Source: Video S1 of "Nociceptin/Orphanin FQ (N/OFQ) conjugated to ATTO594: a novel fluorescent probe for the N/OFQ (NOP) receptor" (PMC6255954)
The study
The authors attached the red fluorophore ATTO594 to the peptide N/OFQ, the natural agonist of the NOP receptor (a member of the opioid receptor family), and test how the labelled peptide behaves on cultured cells and human immune cells.

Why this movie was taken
It is a live-cell test of the labelled peptide. The cells are CHO cells stably expressing human NOP receptor and the chimeric G protein Gαqi5, which couples the receptor to calcium signalling. They are loaded with the calcium indicator Fluo4-AM (green, 488 nm laser; brighter when cytosolic calcium rises). Red (594 nm laser) is the N/OFQ-ATTO594 peptide, applied at 100 nM. Single-panel confocal overlay of both channels, 60x oil objective, cells kept at 4°C. The paper says the peptide is added after 15 s (its figure legend says 30 s; unclear whether real or playback time) and that the video covers about 4.5 min, played at 8 frames per second. No clock or scale bar is printed.

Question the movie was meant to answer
After the labelled peptide is added, do the red and green signals change, and if so where, when and in which cells?

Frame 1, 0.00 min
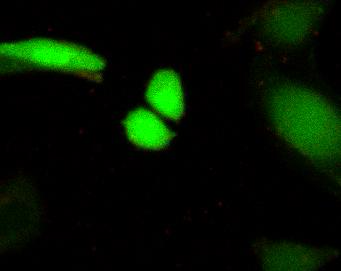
These CHO cells carry human NOP, a receptor that normally signals through Gi and lowers cAMP. The chimeric Gαqi5 reroutes it: agonist-bound NOP should activate phospholipase C, generate IP3 and release calcium from the endoplasmic reticulum, which Fluo4 reports. N/OFQ-ATTO594 therefore tests two steps at once: whether the labelled peptide collects on receptor-bearing membrane, and whether it still activates the receptor. At 4°C endocytosis is strongly slowed in mammalian cells, so bound peptide should stay mostly at the surface; calcium release and pumping may also be slower.

The cells now appear to be in their pre-agonist state. No cell has a continuous ATTO594 outline; the few faint specks on and between cells probably reflect debris, autofluorescence or background. Fluo4 fills the cell bodies diffusely but very unevenly: the two compact neighbours, possibly recent daughters, and the elongated cell are intense, while the broad, spread cells are dim, including the large one in the close-up. Fluo4 is not ratiometric, so this may reflect dye loading, cell thickness or focus as much as resting calcium, although stressed cells with raised calcium are possible. The brightest cells look close to saturation and could hide a further rise, making the dimmer cells the better reporters of a response.

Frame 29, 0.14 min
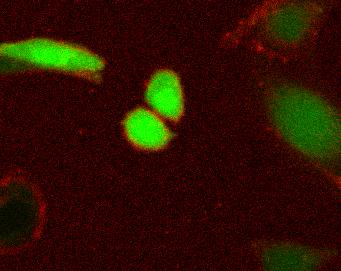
N/OFQ-ATTO594 has now reached the cells and is collecting at their surfaces, probably by binding NOP. The bath signal first rises at 0.12 min. By 0.14 min ATTO594 outlines the nearly Fluo4-free cell and the compact pair, and marks the ruffled margin of the upper spread cell. These edges exceed the bath signal, so the peptide is concentrating there rather than merely surrounding the cells. The dim cell's interior stays darker than the bath, as expected if its membrane excludes the peptide. Binding this fast is plausible because 100 nM is far above the affinity usually reported for N/OFQ, but nonspecific sticking is not excluded. Uneven labelling may reflect receptor number, focal plane or local peptide arrival.

No cell shows a Fluo4 rise yet. The large broad cell is about an eighth dimmer than at the start, but nearly all of that loss came before peptide arrived, so bleaching or slow settling explains it better than anything the peptide did. Binding therefore becomes visible before any calcium response, although saturation could mask one in the brightest cells.

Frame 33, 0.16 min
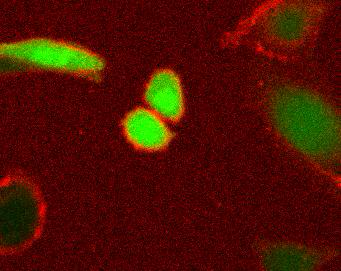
The nearly Fluo4-free cell now fires a calcium transient, the first sign that labelled N/OFQ may activate cells as well as coat them. Its Fluo4 is level until 0.14 min, barely rises at 0.15 min and doubles by 0.16 min. The nucleus, dark until now, fills in until it matches the cytoplasm, as expected when free calcium floods the whole cell. Its outline does not jump and no other cell changes, so a focus or exposure change is unlikely. The onset comes about 0.04 min after peptide reached the bath and just after this cell's rim became labelled, which suits NOP–Gαqi5, phospholipase C and IP3-driven release. A single cell could also respond to the disturbance of addition, or to released ATP, since CHO cells carry native purinergic receptors linked to calcium (PMC9140256).

N/OFQ-ATTO594 keeps loading while its bath level climbs, so binding is not at equilibrium. The upper spread cell's ruffled margin becomes an almost continuous band, and label strengthens around the compact pair, including the cleft between them. The large broad cell labels only weakly along one flank, perhaps because it has fewer receptors or slopes out of focus.

The unsaturated broad cells stay level, so they have not responded yet.

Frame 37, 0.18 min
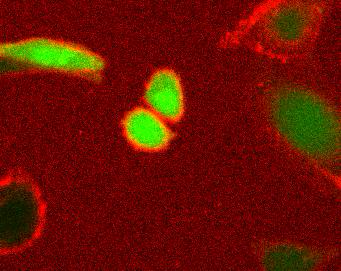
The nearly Fluo4-free cell holds its calcium high, with Fluo4 still nearly twice its resting level and the nucleus as bright as the cytoplasm. A rise held over several frames is a sustained release and not a flicker, probably because NOP–Gαqi5 keeps making IP3 while occupancy climbs; slow pumping in the cold could also prolong it. The large broad, lower broad and upper spread cells stay level although peptide bathes them too. Receptor number, Gαqi5 level or calcium stores may differ between cells, and saturation hides any modest rise in the brightest ones.

The cells are still accumulating N/OFQ-ATTO594 at their surfaces while free peptide in the bath keeps rising, so binding and delivery remain superimposed. The compact pair now has a thicker, more even rim that fills the cleft between them, so peptide reaches even closely apposed membranes. The upper spread cell shows a hazy ATTO594 signal between its labelled margin and its central Fluo4 region. This is probably peptide on the upper and lower membranes of its thin periphery, caught in the same optical section, rather than uptake. The nearly Fluo4-free cell supports that reading, because its interior remains darker than the brightening bath. The large broad cell's flank brightens little beyond the bath, so its extra binding is uncertain.

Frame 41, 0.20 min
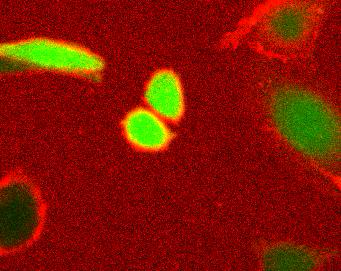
Calcium remains raised in the nearly Fluo4-free cell, while the sudden Fluo4 step that now sweeps every cell is probably not calcium. At 0.20 min Fluo4 jumps within about 0.01 min, by the same factor of roughly 1.3 wherever it is unsaturated: the large and lower broad cells, the upper spread cell, and the dim flank and tail of the elongated cell. IP3-driven release would not be expected to match so closely in cells that differ this much in label and resting signal, so a change in detector gain, laser power or display is the better explanation. Labelled edges and outlines do not jump with it, so it is not a focus shift. Set against that shared step, the nearly Fluo4-free cell stays at about twice rest and the other cells show no response of their own.

The peptide has therefore evoked, at most, one clear calcium response so far, and it came before the shared step. ATTO594 still rises in the bath and at the surfaces. The compact pair's more mixed rim probably reflects brighter Fluo4 signal beneath labelled membrane, not uptake.

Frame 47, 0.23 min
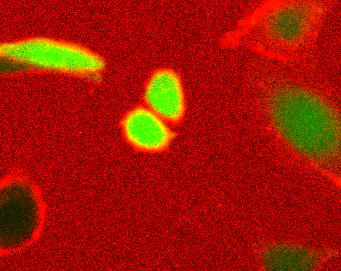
The nearly Fluo4-free cell is now clearing its calcium. Its Fluo4 has fallen from about twice rest to about one and a half times rest, and the nucleus falls with the cytoplasm. Calcium pumps in the endoplasmic reticulum and plasma membrane would bring it down this way once IP3-driven release slackens, even though peptide is still rising around the cell. A response that fades under continuing agonist suggests stores running down or signalling desensitising. The large broad, lower broad and upper spread cells hold the level they reached at the shared step, which fits an instrumental jump better than a calcium transient, because none of them declines with the responding cell.

Bath peptide brightens faster than most labelled edges, reducing the upper spread cell's margin contrast; its receptors may be approaching full occupancy, although display saturation could do the same. A weak ATTO594 tint now spreads through the bright cells and, more faintly, the nearly Fluo4-free cell. Its diffuse form without puncta fits out-of-focus light from the bath and from membrane above and below better than endocytosis, which the cold should suppress. That cell still remains much darker than the bath, so its membrane continues to exclude most peptide.

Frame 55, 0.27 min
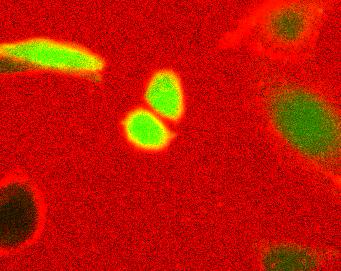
The nearly Fluo4-free cell has almost finished its calcium transient. Fluo4 is back to only slightly above rest, and the nucleus is again becoming darker than the cytoplasm around it. Pumping has therefore outrun release although peptide outside is close to its peak, so the response is brief and is not simply tracking the amount of ligand. The other cells show no comparable rise and fall: the large broad cell changes little, and the upper part of the upper compact cell slips slightly, continuing a decline that began before peptide arrived and is probably bleaching.

The bath brightens steadily until the upper spread cell's labelled margin nearly merges with it. Because the brightest edges are close to display saturation, this loss of contrast shows neither peptide dissociation nor, as I suggested earlier, approaching full receptor occupancy. The responding cell stays dark inside relative to the bath and no cell gains ATTO594 puncta, so there is still no evidence of uptake.

My earlier remark about fast binding needs caution: peptide appeared before the stated 15 s addition, so these labels may not be real time.

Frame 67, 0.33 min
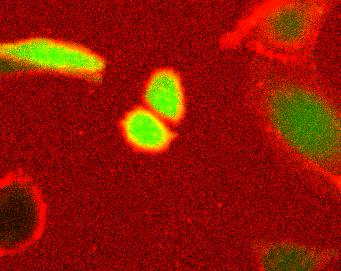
The cells keep N/OFQ-ATTO594 on their surfaces while free peptide around them falls, which is the clearest evidence so far that it is bound and not just surrounding them. The bath signal drops at about 0.30 min and again at 0.33 min, probably as a concentrated local bolus mixes into the dish or is carried off by buffer flow; the same group has perfused its cold-stage coverslips continuously in a related experiment (PMC8782398). A focal shift toward the coverslip could contribute, since small specks now show between cells. Rims persist around the compact pair and the nearly Fluo4-free cell, and the upper spread cell's ruffled margin stands out again, so its earlier fading came from bath glare and not peptide loss. The large broad cell's flank is now clearly labelled too, settling my doubt about its binding. High-affinity NOP binding would explain this retention, but no competitor is present to exclude nonspecific adsorption.

The nearly Fluo4-free cell has returned to its resting Fluo4 level, with its nucleus dark again, so its transient lasted about 0.15 min and ended while its surface was still heavily labelled. The other cells are nearly steady. Its interior stays darker than the bath and no clear puncta form inside cells, so uptake remains unseen.

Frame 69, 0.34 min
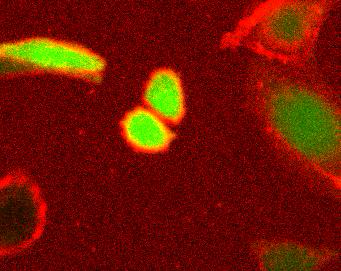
The cells are holding on to surface N/OFQ-ATTO594 as free peptide around them falls again, which strengthens the case for bound ligand. The bath darkens by more than a quarter in this short step, yet the compact pair keeps its rim and labelled cleft, and the nearly Fluo4-free cell and the large broad cell's flank stay outlined. The upper spread cell's margin now resolves into separate bright ruffles and patches, probably folded membrane that bath glare had blurred. Slow dissociation from NOP would explain this retention, although adsorbed peptide could also persist.

The faint ATTO594 tint inside the nearly Fluo4-free cell falls only slightly, by about the same fraction as that cell's rim and far less than the bath. The tint therefore probably comes mainly from peptide on the cell's own upper and lower membranes, blurred into the optical section, and not from bath light. A little peptide inside the cell is not excluded, because it too would persist.

Fluo4 is level in the large broad, lower broad and upper spread cells and at rest in the nearly Fluo4-free cell. The transient has not restarted, so the peptide still bound is not driving a visible second release.

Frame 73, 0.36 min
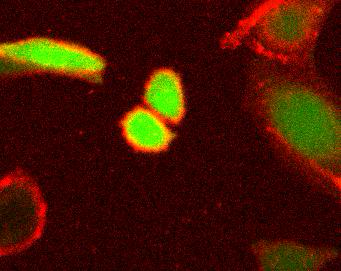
The cells keep their N/OFQ-ATTO594 coat as the local peptide bolus clears further, so surface retention now stands out with little help from the bath. The bath falls steeply at first and more gently by 0.36 min, and looks equally low near and far from cells. That favours mixing into the dish over depletion by binding. Rims persist on the compact pair, the nearly Fluo4-free cell and the large broad cell, though some look slightly thinner. Most of that is probably lost bath light, but a little dissociation cannot be excluded.

The grainy ATTO594 haze around the upper spread cell's centre, and a faint skirt around the large broad cell, outlast the bath signal. This supports my earlier reading of peptide on the membranes of thin, spread edges, although without optical sections shallow uptake is not excluded.

Fluo4 shows no clear new rise: the purer signal in the bright cells and large broad cell is largely what fading ATTO594 overlap would produce.

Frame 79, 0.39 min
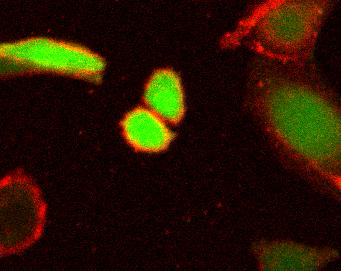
The cells keep their N/OFQ-ATTO594 coat even as free peptide around them falls close to background, so what remains is mostly cell-associated ligand. The bath drops most by 0.37 min and then more slowly. The label survives on the compact pair, the nearly Fluo4-free cell and the upper spread cell's ruffles, as slow dissociation from NOP would predict. The large broad cell's flank is dimmer and patchier, which could mean lost bath light, a focus shift or some unbinding. Its thin skirt stays faintly labelled, with one small spot now distinct. That spot was already faintly visible, so it is probably a membrane fold or aggregate rather than a new endosome.

The nearly Fluo4-free cell's interior is no longer darker than the bath and has a faint ATTO594 tint, so that exclusion argument now lapses. Out-of-focus membrane is likelier than uptake in the cold, but slight entry is possible.

Fluo4 is essentially steady, so continued surface occupancy brings no visible further calcium rise.

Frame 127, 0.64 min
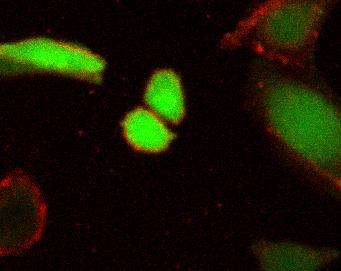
The cells are losing part of their N/OFQ-ATTO594 coat. With the bath almost dark, lost bath light can explain little of this. ATTO594 falls by nearly half on the labelled cells, fastest at first and then more slowly: the compact pair's rim thins, the nearly Fluo4-free cell's outline weakens, and the upper spread cell's ruffles break into patches. Bleaching, dissociation or a slow focus drift could each contribute. The small specks between cells dim too, though somewhat less than the cell rims, so some bleaching or defocus is likely and extra loss from cells by unbinding is possible. My earlier emphasis on slow dissociation therefore needs tempering.

The nearly Fluo4-free cell's interior tint fades with its rim and no new puncta form, which favours out-of-focus membrane over uptake.

That cell also shows a much smaller, briefer Fluo4 flicker at about 0.53 min, roughly a fifth above rest and again filling the nucleus, possibly a minor repeat of its first calcium transient. Fluo4 climbs slowly in the large broad cell, while the compact pair and the lower broad cell dim slightly, as bleaching would do. Sustained NOP–Gαqi5 signalling or store-operated calcium entry could raise calcium in the large cell, but opposite changes between cells also fit focus drift, so that response remains tentative.

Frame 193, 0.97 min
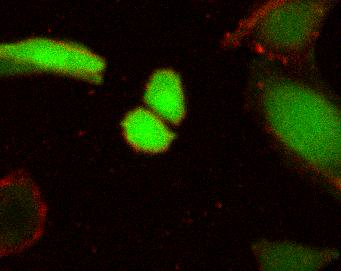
The cells keep losing ATTO594 signal from their surfaces, slowly and without a distinct step. The compact pair's rim and cleft thin further, and the nearly Fluo4-free cell's outline becomes weaker and more broken. The upper spread cell keeps its brightest ruffle patches while the finer label between them fades. With the bath already dark, repeated laser exposure probably bleaches the dye, and some peptide may also be leaving NOP; focus drift could add to either. No new puncta appear inside cells, so the lost surface label is not visibly turning up in endosomes, as expected at 4°C.

Fluo4 continues its gradual climb in the large broad cell, while the upper spread and lower broad cells stay level or dim slightly. Sustained calcium entry in that one cell is possible, but its bright region also widens slightly into the thin margin, which a focal shift could produce. It is not a shared, agonist-timed response, so it adds little evidence for NOP activation.

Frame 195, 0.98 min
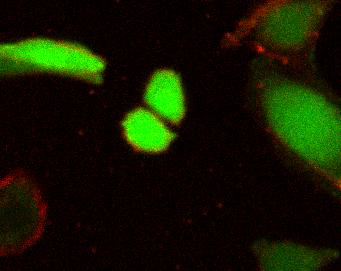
The cells show no new peptide-driven response here, although Fluo4 jumps in all of them at once. From 0.96 to 0.98 min every unsaturated cell brightens by the same factor of about 1.25, including the large broad cell, the lower broad cell, the upper spread cell and the nearly Fluo4-free cell. No fresh peptide arrives, the labelled edges do not move, and strongly and weakly labelled cells change alike. A shared calcium release would be unlikely to match so exactly, so this is probably a second change in detector gain, laser power or display, like the step at 0.20 min. Fluo4 must be compared with its level after each step, and brightness across them cannot be read as calcium.

ATTO594 does not step with Fluo4. It still outlines the nearly Fluo4-free cell, the compact pair and the upper spread cell's ruffles at essentially the same strength, while the specks between cells only flicker. The peptide coat is therefore stable over these moments, with no visible unbinding. No new puncta appear inside cells, so uptake remains unseen.

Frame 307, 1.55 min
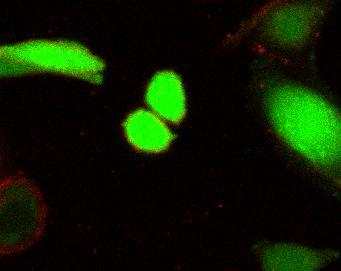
The cells now show a slow Fluo4 rise shared by several of them, while their N/OFQ-ATTO594 coat keeps fading. The large broad cell climbs steadily from about 1.05 min and gains most, over 40% since the shared step at 0.98 min. The lower broad cell gains about 30%, the elongated cell's dim flank more, the nearly Fluo4-free cell about a quarter and the upper compact cell less, while the upper spread cell barely changes. Prolonged NOP–Gαqi5 signalling with store-operated calcium entry, or slow pumping in the cold, could raise calcium this gradually. However, from about 1.1 min the bath, the specks between cells, the large cell's thin skirt and the flat ruffles of the upper spread cell all fade together, much more than the tall compact pair's rim. That suits focus drifting up from the coverslip, which could add to the gain in thick cell bodies. Stress from cold or light is possible too.

A faint wisp of ATTO594 appears beside the nearly Fluo4-free cell at about 1.17 min and soon thins, probably residual free peptide drifting past; no abrupt calcium transient follows. That cell keeps a weak rim and the upper spread cell only patches. No new puncta appear inside cells, so bleaching, unbinding or defocus explains the loss better than uptake.

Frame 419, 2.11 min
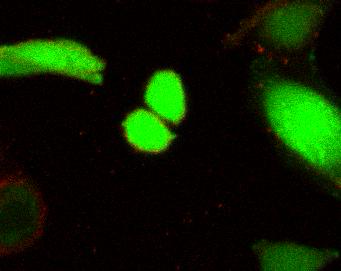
The cells continue their slow Fluo4 drift, but no longer all in the same direction. The large broad cell still brightens gradually and its near-saturated core spreads outward, while the lower broad cell gains slightly. The elongated cell's dim flank keeps filling in as its brightest part becomes patchier and duller, and the upper spread cell is flat or slightly dimmer. Calcium could still be creeping up through sustained entry or slow clearance in the cold, but one cell changing oppositely in two places suits a small shape or focus change better than a uniform calcium rise. The large cell's thin skirt now shows Fluo4 slightly more clearly, and the specks between cells persist, so my steady upward focus drift is less convincing.

ATTO594 keeps fading from the nearly Fluo4-free cell's rim, the compact pair and the upper spread cell's margin, probably through bleaching with some unbinding. No new puncta appear inside cells, so the loss still shows no sign of uptake.

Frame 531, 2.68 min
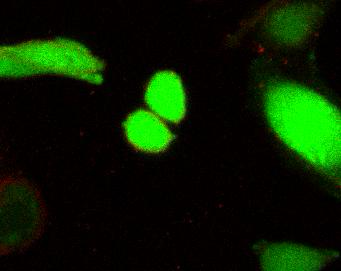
The broad cells continue a slow Fluo4 rise, and the nearly Fluo4-free cell adds one brief calcium event. The lower broad cell gains more than a quarter in this interval. The large broad cell still brightens gradually, its saturated core reaching further toward a margin that barely moves, so spreading of the cell does not explain the gain. Sustained calcium entry or weak pumping in the cold could. Its thin skirt brightens and then dims again in step with the background and with spots near the coverslip, as a small wobble of focus would make them do, while the body keeps climbing throughout. Focus alone therefore explains the body's rise poorly, although thickening of the cell remains possible. The elongated cell evens out as its dim flank fills and its brighter part dulls, while the upper spread cell stays flat.

At about 2.56 min the nearly Fluo4-free cell's Fluo4 rises by roughly a fifth, more in the nucleus, and largely subsides within about 0.05 min. Too small and late to credit to peptide arrival, it may be a spontaneous or residual store release.

ATTO594 keeps fading from that cell's rim, the compact pair and the upper spread cell's margin. The specks weaken too, which favours bleaching or defocus, though some unbinding is possible. No cell gains puncta, so uptake remains unseen.

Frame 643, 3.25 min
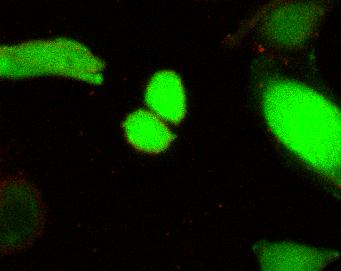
The broad cells stay on the same slow Fluo4 climb, with no abrupt calcium event. The lower broad cell gains about another seventh. The large broad cell's saturated core widens a little more and its visible edge creeps outward, so modest spreading could join sustained calcium entry or weak pumping in the cold, although a brightening edge also looks wider. Its thin skirt is brighter again, but the spots near the coverslip recover slightly with it, so a focus wobble explains the skirt better than calcium does. The elongated cell's bright part keeps falling while its flank holds level, and the lower compact cell dulls slightly, so this is not a uniform agonist response.

N/OFQ-ATTO594 keeps fading from the nearly Fluo4-free cell, whose rim is now broken and weak, while the brightest deposit beside the upper spread cell persists. Bleaching, unbinding and defocus remain inseparable. No cell gains internal puncta, so the lost surface label still shows no visible sign of uptake.

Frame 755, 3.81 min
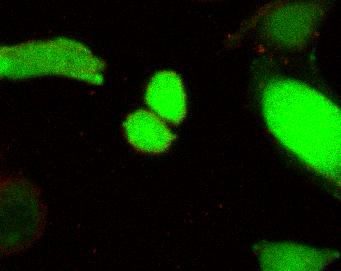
The cells keep diverging slowly in Fluo4, which suits cell-specific calcium handling better than a fresh response to the peptide they all share. The lower broad cell gains about another seventh, and the large broad cell's saturated core fills a little more toward its margin, while the elongated cell's bright part and the lower compact cell dull slightly and grow patchier. Bleaching of Fluo4 or gradual calcium clearance could explain the dimming cells. The two broad cells would then need continuing calcium entry, weak pumping in the cold or light stress, unless their bodies are thickening or shifting in focus. The large cell's outer edge advances only marginally, so spreading contributes little.

Surface ATTO594 changes little: a weak rim persists on the nearly Fluo4-free cell and the lower compact cell, and the deposit beside the upper spread cell flickers without a clear trend. The remaining peptide is therefore lost only slowly, and no new puncta inside cells suggest uptake.

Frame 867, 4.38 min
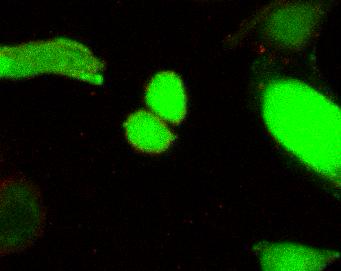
The lower broad cell now shows the clearest calcium-indicator gain, brightening by about a quarter in this interval with no sudden event. The nearly Fluo4-free cell also rises gently, most visibly around its nucleus, and the upper spread cell gains slightly. The large broad cell's saturated core fills a little further while its outer edge holds nearly still; saturation now hides most of any further rise. The elongated cell's old bright part dulls slightly and shows lengthwise streaks, while its dim flank brightens, so dye-bright cytoplasm is probably being redistributed by a shape or focus change as much as calcium is changing. Sustained calcium entry, weak pumping in the cold or light stress could act differently in each cell, but without an unstimulated control the drift cannot be credited to NOP.

N/OFQ-ATTO594 persists weakly on the lower compact cell and the nearly Fluo4-free cell, and in the deposit beside the upper spread cell. Bound ligand could explain the rims, though nonspecific adsorption is not excluded. The skirt spot beside the large cell was already there, and no new internal puncta indicate uptake.

The labels now approach the stated 4.5 min, so they may be near real time. The nearly Fluo4-free cell's first transient would then have begun about 2 s after peptide arrived and lasted about 9 s.

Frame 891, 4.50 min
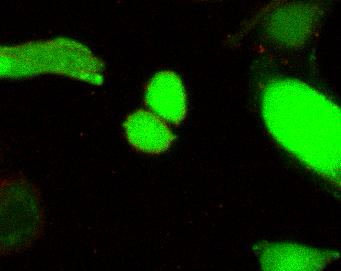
The cells show no new response: both signals hold over these few seconds, varying only as much as they flicker. N/OFQ-ATTO594 still marks the compact pair's cleft and the lower cell's rim, the faint edge of the nearly Fluo4-free cell and the deposit beside the upper spread cell. No cell gains internal puncta, and Fluo4 stays level, with the large broad cell still saturated.

The cells have thus bound peptide quickly at their surfaces and kept a dwindling part of it, without visible uptake, as expected at 4°C. I earlier credited the persistent rims to slow dissociation, but unless the dish was thoroughly washed, dilute peptide too dim to display could also keep rebinding NOP. Activation is best supported in one cell: the nearly Fluo4-free cell's transient from 0.16 min fits Gαqi5-driven calcium release soon after binding. The jumps shared by all cells at 0.20 and 0.98 min are probably instrumental, and the later drift differs between cells. Trials with a NOP antagonist or receptor-free CHO cells would be needed to show that binding and calcium depend on NOP.

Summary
N/OFQ-ATTO594 should bind NOP, and Gαqi5 should turn receptor activation into IP3-driven calcium release, which Fluo4 reports. The peptide arrived at about 0.12 min and outlined cells by 0.14 min, most clearly the compact pair, the nearly Fluo4-free cell and the upper spread cell. Bath peptide then fell, mostly between 0.30 and 0.39 min, leaving labelled rims that faded over the following minutes. No new internal puncta appeared, as expected with endocytosis slowed at 4°C.

The nearly Fluo4-free cell gave the one clear early calcium transient: Fluo4 doubled by 0.16 min, filled the nucleus and returned to rest by about 0.32 min. Two abrupt steps, about 1.3-fold at 0.20 min and 1.25-fold at 0.98 min, struck every unsaturated cell equally and are probably instrumental. Beyond them, the large broad cell rose to saturation and the lower broad cell tripled from 0.98 to 4.50 min, while the upper spread cell ended near its starting level. The deposit beside it was present at 0.00 min; it gained peptide and then faded back, so its persistence is not evidence of retention. Label times may not be real time.

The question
Partly answered. Surface ATTO594 clearly rises after addition: rims absent at 0.00 min surround several cells at 0.23 min and outlast the bath peptide at 0.39 min. They weaken by 2.11 min and are faint at 4.50 min. Binding is therefore clear, though its dependence on NOP is untested.

Fluo4 also changes, but unequally. One well-labelled cell responds within about 0.04 min of peptide arrival, as agonist-driven release should. The two broad cells rise slowly from about 1 min, the elongated cell's bright part dims as its flank fills, and the lower compact cell dims late. Saturation could hide early responses in the bright cells, and without vehicle or antagonist controls none of these changes can be assigned to NOP.

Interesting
1. Only the nearly Fluo4-free cell shows a clear early transient, followed by small flickers at about 0.53 and 2.56 min. It may have more receptor or Gαqi5, or low dye loading may simply leave its response unsaturated; ATP released by the addition could also act on native purinergic receptors (PMC9140256). I am confident of the transient, but not of the cause. Repeating addition with vehicle, a NOP antagonist and purinergic blockers, with gain fixed, would separate these.

2. The two broad cells gain Fluo4 for minutes after most bath peptide has gone. Their rise continues while coverslip spots and the thin skirt brighten and dim together, so focus wobble alone explains it poorly. Sustained calcium entry, weak pumping in the cold or light stress remain. Calcium-free medium and ratiometric imaging would test this.

3. Surface label fades without visible uptake, fast at first and then slowly. Bleaching, unbinding and defocus all fit. Comparing different exposure intervals would measure bleaching; adding excess unlabelled N/OFQ would prevent rebinding and expose dissociation, with focus locked. An acid wash could then reveal any peptide hidden inside.

